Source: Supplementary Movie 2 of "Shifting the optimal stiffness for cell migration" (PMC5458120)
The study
The authors build a computer simulator of cell migration based on molecular motors and adhesion "clutches", and test it with cultured cells on gels of different stiffness, including U251 human glioma cells.

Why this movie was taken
It is a sample of the migration recordings of untreated U251 cells. Cells were plated sparsely on collagen I-coated polyacrylamide gels and left overnight before imaging. Three panels, left to right: Young's modulus 4.6, 100 and 200 kPa (labelled). Phase contrast, 10x objective, no fluorescent marker. Coloured lines (red in the left panel, blue in the other two) are trajectories of cell centroids from a segmentation and tracking program; only user-selected cells are tracked. One frame every 15 min; the printed clock appears to be h:min and runs from 00:00 to 15:00 (61 frames), although the caption says 10 hours. Scale bars 100 µm.

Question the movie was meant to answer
How do the shape and movement of untreated U251 cells compare on gels of these three stiffnesses?

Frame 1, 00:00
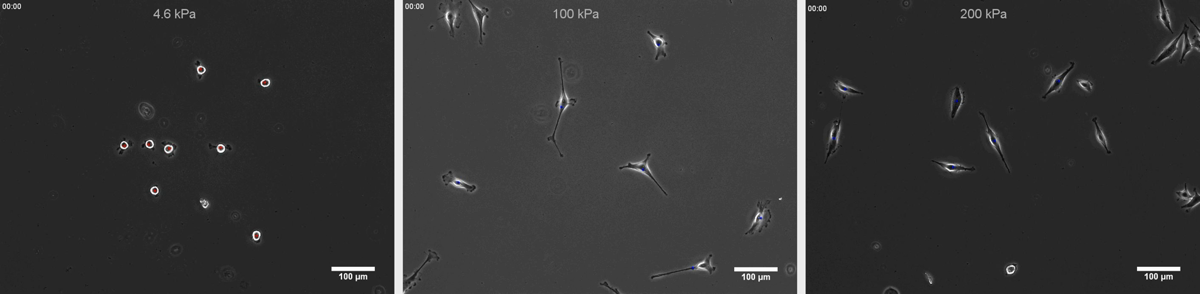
U251 glioma cells crawl by coupling their actin cytoskeleton to the collagen I under them. Actin polymerizes at the tips of protrusions, myosin II pulls the filaments rearward, and integrin-based adhesions act as clutches that pass this force to the gel. Gel stiffness sets how fast load builds on each clutch. In motor-clutch models, clutches on a very compliant gel build force slowly, while on a very stiff one they can fail before enough of them engage, so traction and migration may peak at an intermediate stiffness. The experiment asks where these cells fall on that range.

After a night on the gels, the cells already differ. At 4.6 kPa the cell bodies are compact, round and phase-bright, so they are thick and barely spread. Several still carry short, dark protrusions, in one cell an opposed pair, so actin can protrude here, but adhesion is probably too weak to flatten the body. At 100 kPa the cells are spread and polarized: one three-armed cell has a long, thin process, its arms presumably competing for the cell body, and a neighbour has a broad, ragged-edged lamella. At 200 kPa most cells are spindles with two tapered ends, generally shorter than the longest 100 kPa cells. Since plating was hours ago, these shapes are probably sustained responses to stiffness. One frame cannot yet show motility.

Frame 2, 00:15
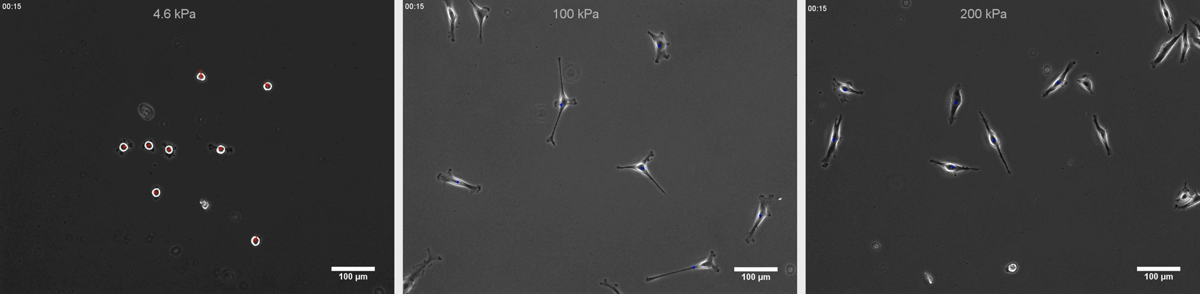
On the stiffer gels, the cells are remodelling their ends faster than they move their bodies. At 200 kPa, one close-up spindle lengthens at both tips, by several micrometres, while its neighbour's tracked body barely shifts. Opposed ends pulling with similar force would give this tug-of-war, with actin growth reshaping the tips but no net travel. Beside them, the small compact cell opens into a triangular, pointed form, so adhesion and protrusion are still being rebuilt there.

At 100 kPa, the broad, ragged-edged cell narrows into a spindle, another cell elongates, and the longest cell draws in the hooked end of its lower process, probably as adhesions there let go.

The 4.6 kPa cells stay round, yet two have shifted by roughly 10–15 µm while neighbours and debris hardly moved, so stage drift does not explain it. Poor spreading therefore does not mean immobility, but one interval cannot separate crawling from loosely held cells being displaced.

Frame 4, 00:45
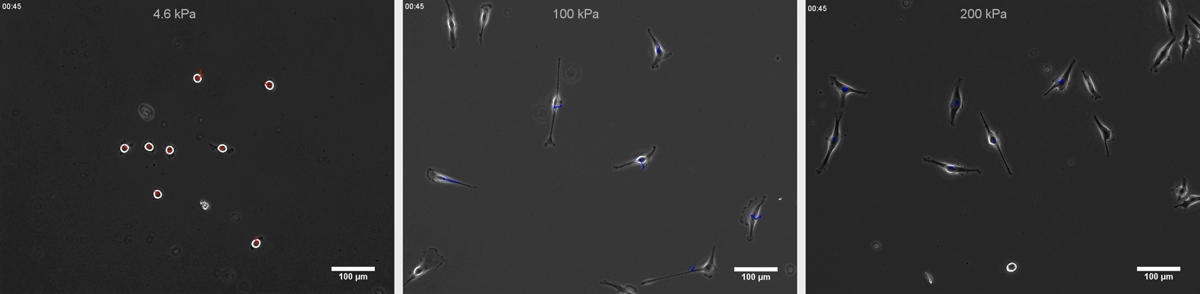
At 100 kPa, losing an arm now moves cells. The three-armed cell's long, thin process shortened only slightly over the first 15 min, then disappeared over the next 15. The body shifted about 10–15 µm away from it and became phase-bright between the two remaining arms. This slow-then-abrupt sequence fits adhesions failing together under myosin tension, after which the opposing arms pull unbalanced. Part of the centroid jump simply reflects lost area, but the body itself moved too.

The left-hand spindle instead breaks symmetry: one end spreads into a broad front and advances roughly 20–25 µm, while the other narrows and begins to retract. Another cell fans a lamella out sideways.

At 200 kPa, the small triangular cell completes its spreading into a spindle, and one cell becomes clearly three-armed. Most tracked bodies stay nearly in place, consistent with balanced ends.

The 4.6 kPa cells remain round; one shifts by several micrometres, the rest barely more than debris.

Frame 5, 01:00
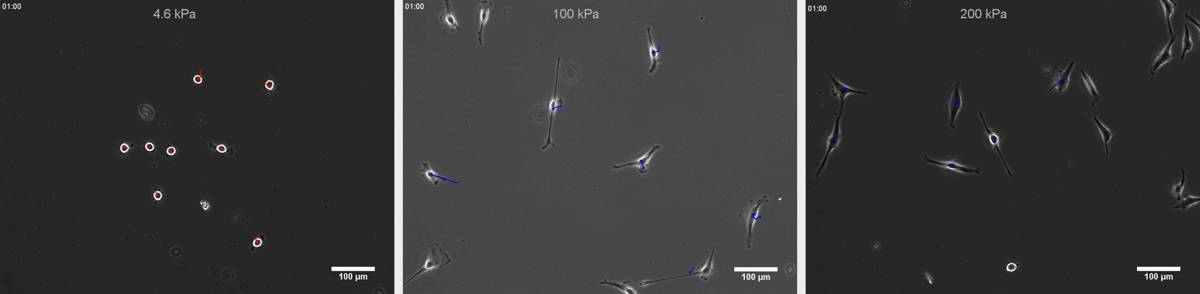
The 100 kPa cells are completing steps begun earlier: rear release follows front spreading, and new protrusions replace lost ones. The left-hand spindle has pulled in most of its narrow tail, and its body has shifted roughly 25 µm toward the broad front and become phase-bright. Front growth first and rear detachment later is a classic crawling cycle, probably ended by myosin pulling the rear adhesions loose.

The cell that lost its third arm now pushes out a short, dark protrusion on the same side, so actin assembly has restarted there and its new polarity is not yet fixed. In the upper tracked cell, the side arm thins to a thread while the lower end advances about 10–15 µm, consistent with competing protrusions sharing limited actin or clutches. The right-hand cell still holds the ragged lamella it fanned out sideways. The longest cell keeps its upper tip in place, extends one branch of its forked lower end and lets the other thin.

At 200 kPa, one upper spindle shortens and the two left-hand cells extend processes until they meet, but most bodies barely travel. The 4.6 kPa cells keep compact bodies with little displacement.

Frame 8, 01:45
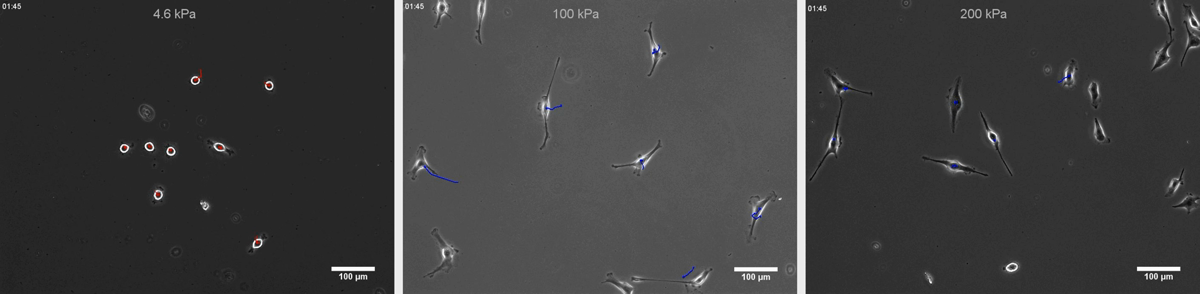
At 200 kPa, three neighbouring cells contract toward compact shapes without travelling far. The lowest loses its bottom process within 15 min, and the other two pull in their ends more gradually; each finishes about a third shorter. Failing clutches under myosin tension would explain this. Elsewhere on this gel, the left and horizontal spindles lengthen by over 20 µm with nearly stationary bodies, so tug-of-war persists.

At 100 kPa, rear release again produces travel: the untracked lower-left cell sheds its long tail in 15 min, its body jumps roughly 25–30 µm, and it then sprouts new arms. The left-hand tracked cell re-elongates, turns and becomes three-armed. The longest cell ruffles along its flank and its body slides about 15–20 µm sideways between nearly fixed tips, so side protrusions can pull too.

At 4.6 kPa, the two best-spread cells stretch between the short, dark, opposed protrusions they carried at 01:00, and both bodies become oval. Their protrusions therefore hold well enough here to elongate a cell, yet these cells barely move.

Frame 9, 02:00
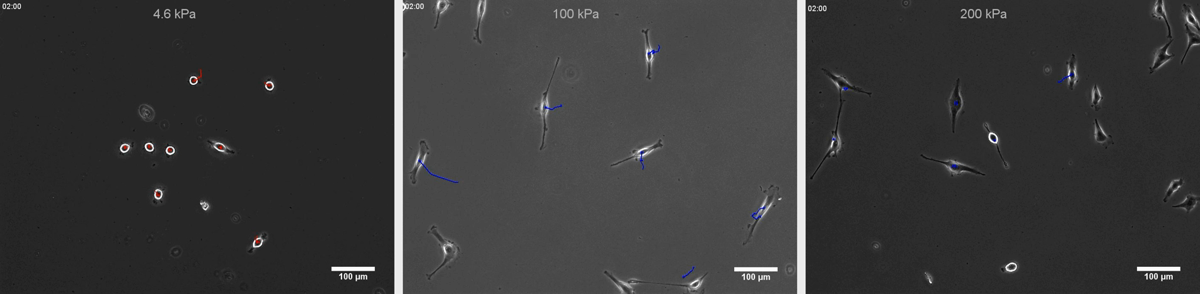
At 200 kPa, one spindle rounds up, probably to enter mitosis. Its body was already thick and phase-bright by 01:00, and in the last 15 min both processes shorten to thin extensions of a compact body. In dividing cells generally, regulated disassembly of focal adhesions allows this rounding while retraction fibres keep the cell anchored (PMC9106588). Interphase cells that lose adhesion can round up in a superficially similar way (PMC10165398); a division would settle it. Above it, a previously compact cell re-extends both ends, so contraction there was reversible.

At 100 kPa, tension straightens cells between opposed ends. The left-hand cell loses its third arm and becomes a spindle again, while the central cell's body shifts roughly 15–20 µm into line with its two tips. The lower-right cell lengthens at both ends instead.

At 4.6 kPa, bodies scarcely move, but short dark protrusions persist beside several round cells and the best-spread cell lengthens slightly. Actin is active there without producing much travel.

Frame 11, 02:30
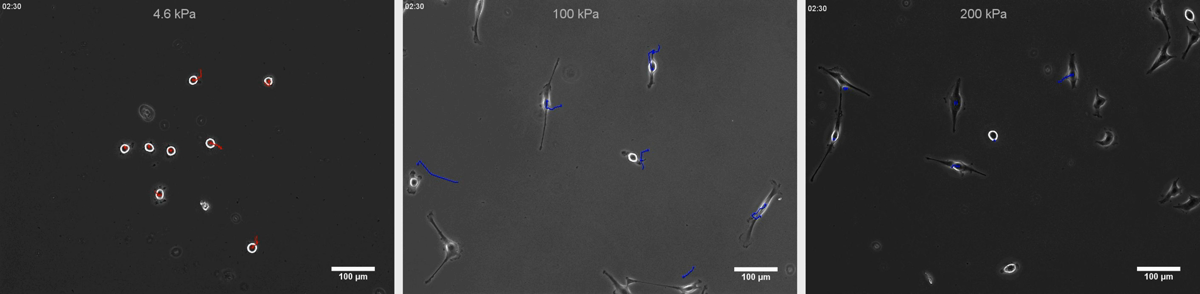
Cells on all three gels lose anchored ends, and two causes have to be separated: failing adhesions and entry into mitosis. At 4.6 kPa, the two best-spread cells keep both processes until 02:15, then become smooth spheres by 02:30, each about 20 µm away toward one former tip. They lose both ends together and finish fully round, which fits mitotic rounding at least as well as clutch failure. Either way, protrusions did anchor on this gel, and the travel here comes from recoil.

At 100 kPa, the upper cell loses its top process first and its body slides about 30 µm down. The left-hand and central cells collapse later, by roughly 50 and 35 µm, toward an end that still holds; the left-hand jump is missing from its track, which would understate motility.

At 200 kPa, the suspected mitotic cell draws in its remaining process and becomes a sphere in place, unlike these sideways collapses. That favours mitosis, but it has not divided. A cell in the upper-right cluster also rounds up. A compact cell flattens into a crescent, while most tracked spindles stay anchored at both ends.

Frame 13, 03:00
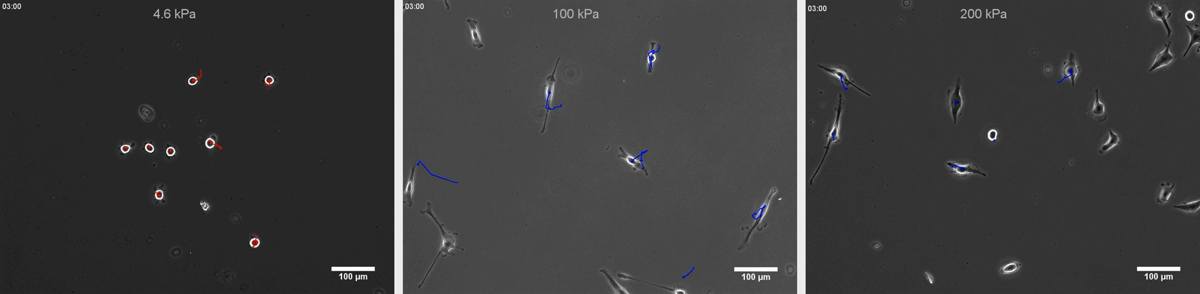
Respreading after collapse now separates the gels. At 100 kPa the left-hand and central cells, nearly round at 02:30, put out opposed protrusions within 15 min and are spindles by 03:00, so actin assembly and new clutches quickly restore polarity. An untracked upper cell goes through both phases, collapsing by 02:45 and then re-elongating. The tracked upper cell reverses: its top process regrows, its lower one withdraws, and its body recoils roughly 20 µm upward. The longest cell abruptly loses about 45 µm from its lower end, but its body moves much less.

At 4.6 kPa the two cells that rounded up stay spherical, apart from a small protrusion beside one. Unlike the 100 kPa collapses, they do not rebound, which favours mitosis, though failure to stabilise new adhesions remains possible.

At 200 kPa the horizontal spindle's left process retracts about 50 µm, faster in the second interval, yet its body shifts under 10 µm. Two touching cells separate; the upper one's track jump exaggerates its travel, as the earlier point lay off its body. The suspected mitotic cell remains round and undivided.

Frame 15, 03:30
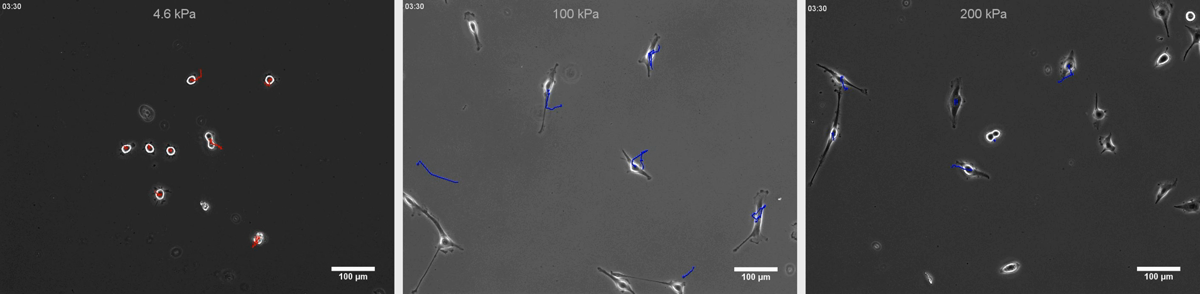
The suspected mitotic cell at 200 kPa has divided, settling the question raised at 02:00. By 03:15 two phase-bright daughters sit side by side where the sphere was, and at 03:30 they are still round and touching. Cytokinesis therefore came about 75 min after rounding, and this displacement is not migration. In the upper-right cluster, a spindle kept its shape until 03:15 and is now a bright oval, either entering mitosis or losing adhesion.

At 4.6 kPa, both cells that rounded together at 02:30 change shape in the last 15 min. One becomes a bright, two-lobed body about 45 µm long. The lowest turns rough, lobed and less sharply phase-bright. Division fits both, with the rough surface coming from blebbing during cytokinesis, but neither yet shows separate daughters.

At 100 kPa, the central cell resolves its forked end into one thin process, and the upper cell lengthens by about 30 µm. The right-hand spindle's upper end broadens into a ragged lamella and swings sideways roughly 30 µm, so its anchorage there has changed. At 200 kPa the horizontal spindle's body moves about 15 µm toward its surviving process.

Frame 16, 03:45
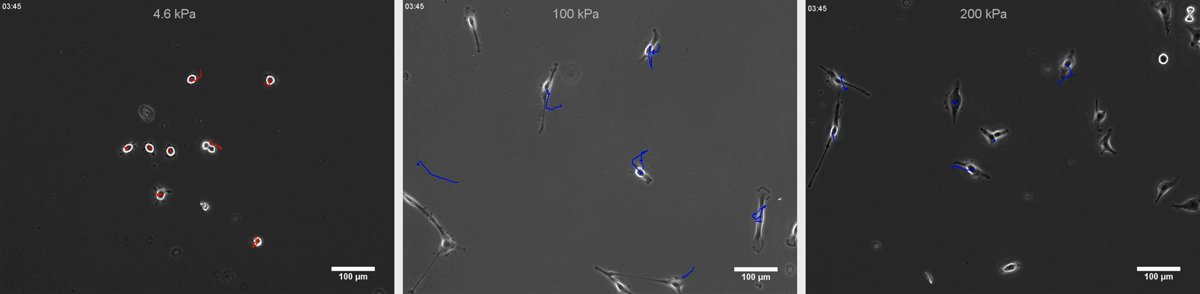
Mitosis accounts for several of the rounded cells. At 4.6 kPa, the two-lobed body has resolved into two round, touching daughters about 75 min after it rounded. Division therefore proceeds even where spreading is poor. The lowest cell is compact and bright again, so its brief roughness was not flattening; blebbing during cytokinesis is likely, but two daughters are not yet resolved.

At 200 kPa, the earlier daughters lose their bright, spherical form and spread into a dark, pointed pair within 15 min, so they rebuild adhesion quickly. At the upper right, a round cell becomes two-lobed, probably in cytokinesis, and the recent bright oval is now a sphere, which favours mitosis there too.

At 100 kPa, the central cell loses its upper process and recoils roughly 15–20 µm the other way, while the right-hand spindle sheds its slanted lower tail with little body travel.

Other 4.6 kPa cells keep short radial spikes but barely move.

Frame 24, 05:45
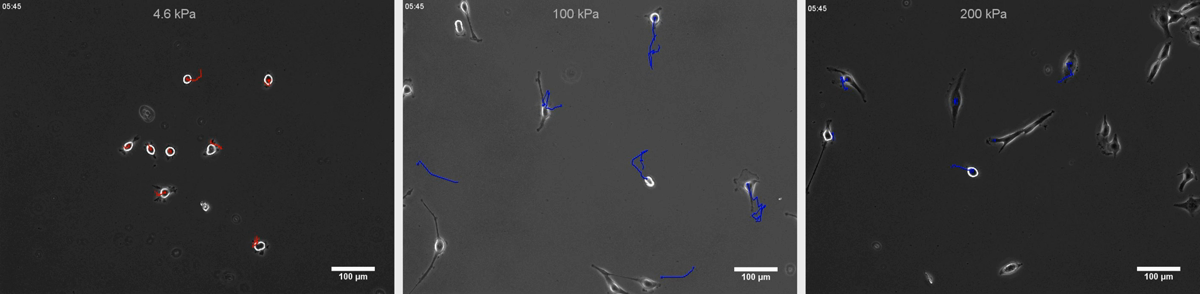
Cell division now interrupts migration on all three gels, and daughters rebuild adhesion faster on the stiff ones. At 200 kPa, the upper-right sphere is two-lobed by 04:30, confirming mitosis; its daughters sprout processes by about 05:00 and become end-to-end spindles by 05:30. The daughters of the 03:15 division stay joined and stretch as one three-armed chain from about 75 to over 160 µm, mainly because one of them pushes its free end outward. The tracked horizontal cell rounds up there, and the left spindle becomes a bright body between a thin tail and a short upper process; either could be entering mitosis.

At 100 kPa, the central cell recoils into a sphere by 04:45 and is pinched at its middle at 05:30, which marks cytokinesis. An untracked upper-left sphere also becomes two-lobed. The upper tracked cell crawls slowly upward, then covers roughly 40 µm in two steps as its rear comes in and it rounds, so retraction supplies much of that travel.

At 4.6 kPa, bodies barely move. The lowest sphere elongates by 04:30 and shows two dark centres in one outline by 05:15, so it has probably divided too. Two hours after furrowing, both pairs remain bright and pressed together.

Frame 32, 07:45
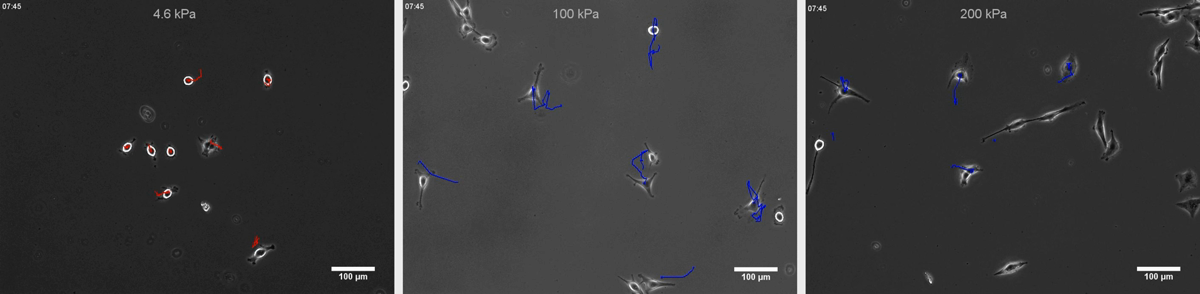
Two suspected mitoses have become divisions. At 200 kPa, the tracked sphere holds its shape until 06:45, is two-lobed by 07:00, and its daughters sprout processes by 07:45. At 100 kPa, the central cell's halves stay stacked until 06:30, then spread as two neighbours by 06:45. Two other rounded cells are undecided: the left 200 kPa ball keeps a short upper process until 07:30 and its tail throughout, and the upper 100 kPa cell puts out processes at 06:15 before becoming a smooth sphere by 06:30. At the lower left of that gel, a cell rounds between two long processes and is gone from its place by 07:45, so its anchors have let go.

Crawling also continues. At 200 kPa, the middle spindle broadens its upper end, loses its lower process by 07:00, then carries its body up by most of about 60 µm before 07:30, escaping tug-of-war when its rear clutches fail. The upper-left cell gains three arms, but barely travels. At 100 kPa, the originally longest cell collapses about 60 µm upward by 06:30, then respreads within 15 min.

At 4.6 kPa, both daughter pairs at last spread, about four hours after furrowing: the lowest extends a process by 06:30 and is about 80 µm long by 07:45, while the middle pair flattens. Spreading is possible here but slow, and brings little travel.

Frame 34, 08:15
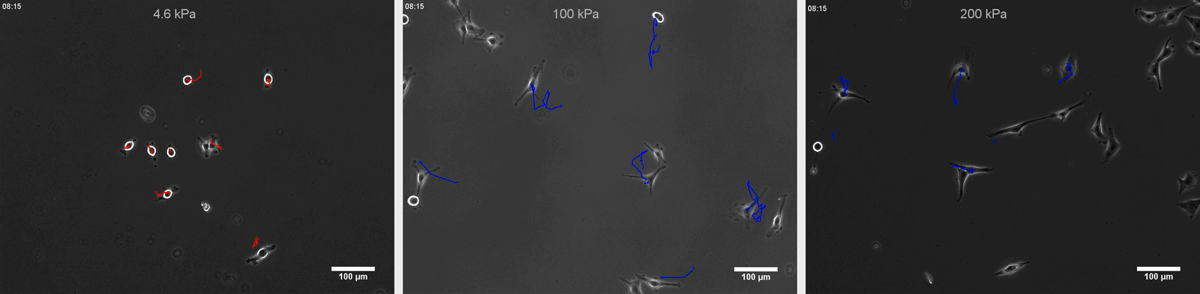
Newly divided cells at 200 kPa rebuild adhesion faster than they travel. The two lower daughters open from a compact pair into elongated cells set at a right angle within 15 min, and together reach about 110 µm by 08:15, while the place where they meet barely moves. Each daughter evidently finds new clutches in its own outward direction. The older daughter pair pulls its two bodies apart along a thin connection. The left ball's tail shrinks to a small bead without pulling the ball back, so that tail probably carried little tension; the ball still has not divided.

At 100 kPa, a round cell at the lower right becomes a spindle of roughly 100 µm in 30 min, and the originally longest cell thins one of its three arms while lengthening another. The upper sphere turns ragged and lobed, then forms an oval nearly 40 µm long, shifting about 30 µm. Cytokinesis with blebbing fits, about 90 min after it became fully round, but two daughters are not resolved. A sphere appears within 15 min beside an intact cell at the left edge. It is not that cell's daughter, and may be the lower-left cell that let go by 07:45.

The 4.6 kPa cells barely change.

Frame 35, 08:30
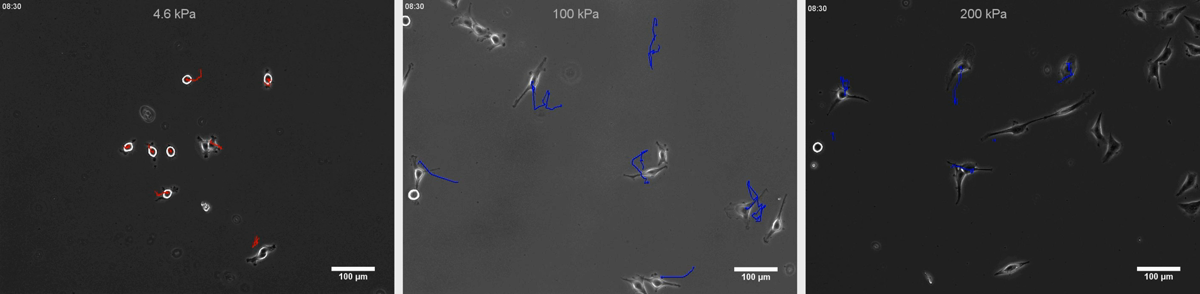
The upper rounded cell at 100 kPa, or the pair it may have become, has probably lost its hold on the gel: it vanishes within 15 min, leaving neither spread daughters nor a body beside its track. Complete detachment fits best, although it was near the field's edge and could have rolled out. Some of its recent displacement was therefore probably drift rather than crawling.

At the left edge of that gel, the three-armed cell advances its upper tip by roughly 10 µm and its body by slightly less. Its side arm thins to a thread with the tip still anchored, suggesting that the upper front is gaining control. The neighbouring sphere moves about 13 µm with the retracting lower process, supporting a loose attachment to that cell. Elsewhere, the originally longest cell lengthens and one central daughter elongates.

At 200 kPa, the upper of the two older daughters extends its free end and turns it upward, while both bodies shift little. At 4.6 kPa, bodies again scarcely move.

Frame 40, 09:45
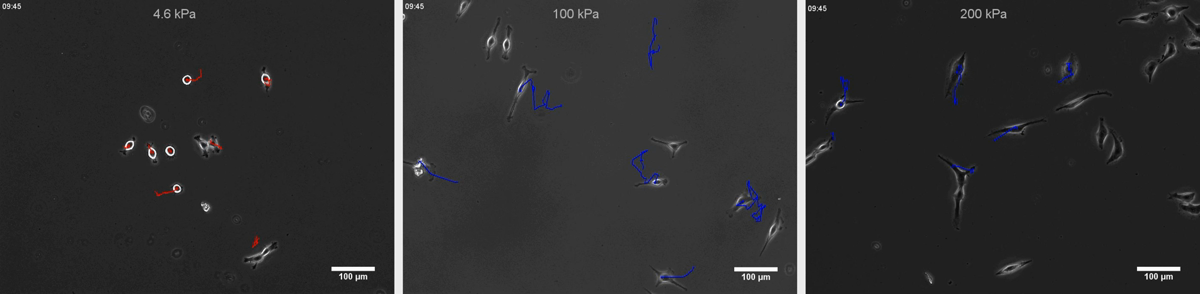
The 200 kPa ball divides: it bends at 09:00, is two-lobed by 09:15, and its daughters spread into pointed shapes by 09:45. Its body had looked bright for over three hours, but it kept an upper process until 07:30 and became fully round above its tail only by 07:45. Cleavage thus came about 90 min after full rounding, close to the 75 min of the first division.

On the same gel, the older daughters part by 09:15 as the thin connection between them breaks. In the lower pair, one daughter extends its free end by over 60 µm while its sister holds two arms anchored.

At 100 kPa, the left-edge cell pulls in its lower process and rounds by 09:00, with the sphere pressed against it. By 09:45 both are a ragged, lobed mass; vigorous blebbing, late division or cell death are all possible. The originally longest cell shortens, then regrows its lower process, and the central daughters move apart.

At 4.6 kPa, one single cell creeps about 20 µm and ends without visible protrusions, so slow travel is possible without elongation. The two daughter pairs keep lengthening, but other bodies barely move.

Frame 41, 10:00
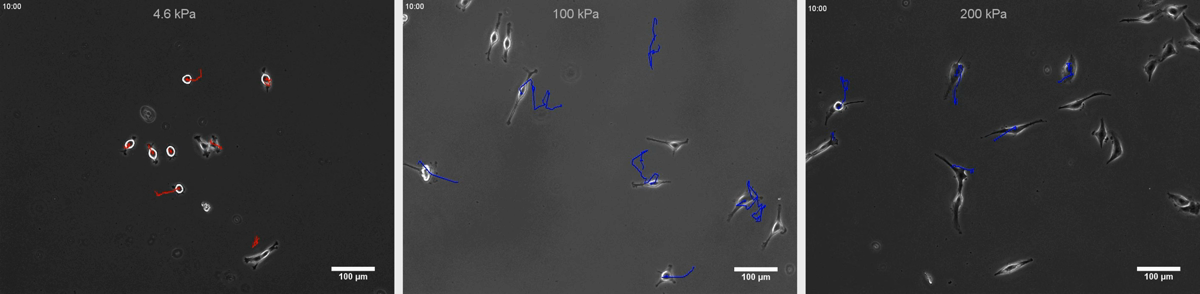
The 100 kPa cells show body position being negotiated between anchored ends. The originally longest cell's body slides roughly 10 µm toward its lower process, whose tip gains several micrometres, while one branch of its forked upper end thins and the other holds. Actin growth at the lower tip, with contraction drawing the body after it, fits this small step without wholesale rear release. In the neighbouring pair, the left cell's body moves about 10 µm up although its lower tip stays attached, whereas the right cell extends at both ends and its body barely shifts.

The left-edge mass pulls into a compact, scalloped oval, and its dark spread margin breaks into small spots, probably retraction remnants. Strong cortical contraction with blebbing seems likely, but death and late division remain possible.

At 200 kPa, the lower daughter's free end advances by roughly 10 µm and its body by about as much, so translocation is keeping up with protrusion. The 4.6 kPa cells scarcely change.

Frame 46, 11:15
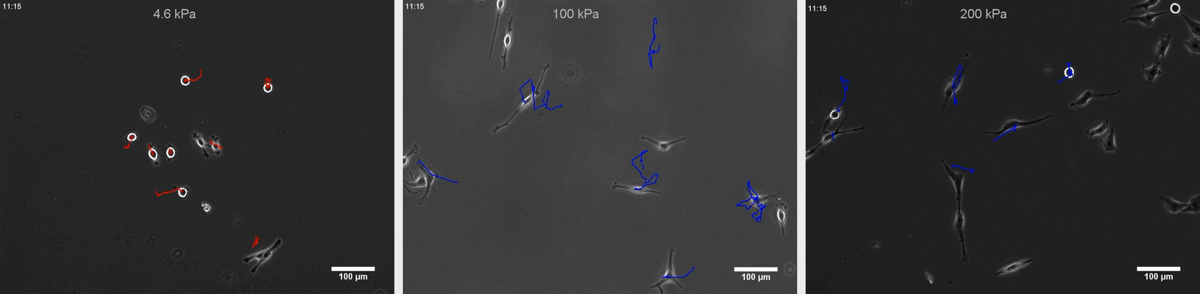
The 100 kPa left-edge mass is alive: it forms a chain of lobes by 10:30, flattens by 10:45 and makes broad, curved lamellae by 11:15. Three lobes where two cells stood favour a division during the blebbing phase over the death I considered. Nearby, one of the upper paired cells crawls about 80 µm, trailing a long process whose tip stays anchored, so adhesion at the rear slows its release without stopping travel. The small central spindle rounds by 10:30 and re-extends by 10:45, another quickly reversible collapse.

At 200 kPa, an upper tracked cell becomes a sphere in place within 30 min and stays so for 45 min, which suggests mitosis; another sphere appears near the top edge. The two sisters that parted earlier grow tips to within roughly 15 µm of each other, then one withdraws about 25 µm in the last 15 min. Ordinary clutch failure is as plausible as contact repulsion, since no contact is resolved. In the lower pair, one daughter extends its free end by a further 60–65 µm and its body follows by nearly 50 µm, so it crawls persistently while a strand still links it to its sister.

At 4.6 kPa, two slightly elongated single cells round up and shift about 15 µm each; most others stay put.

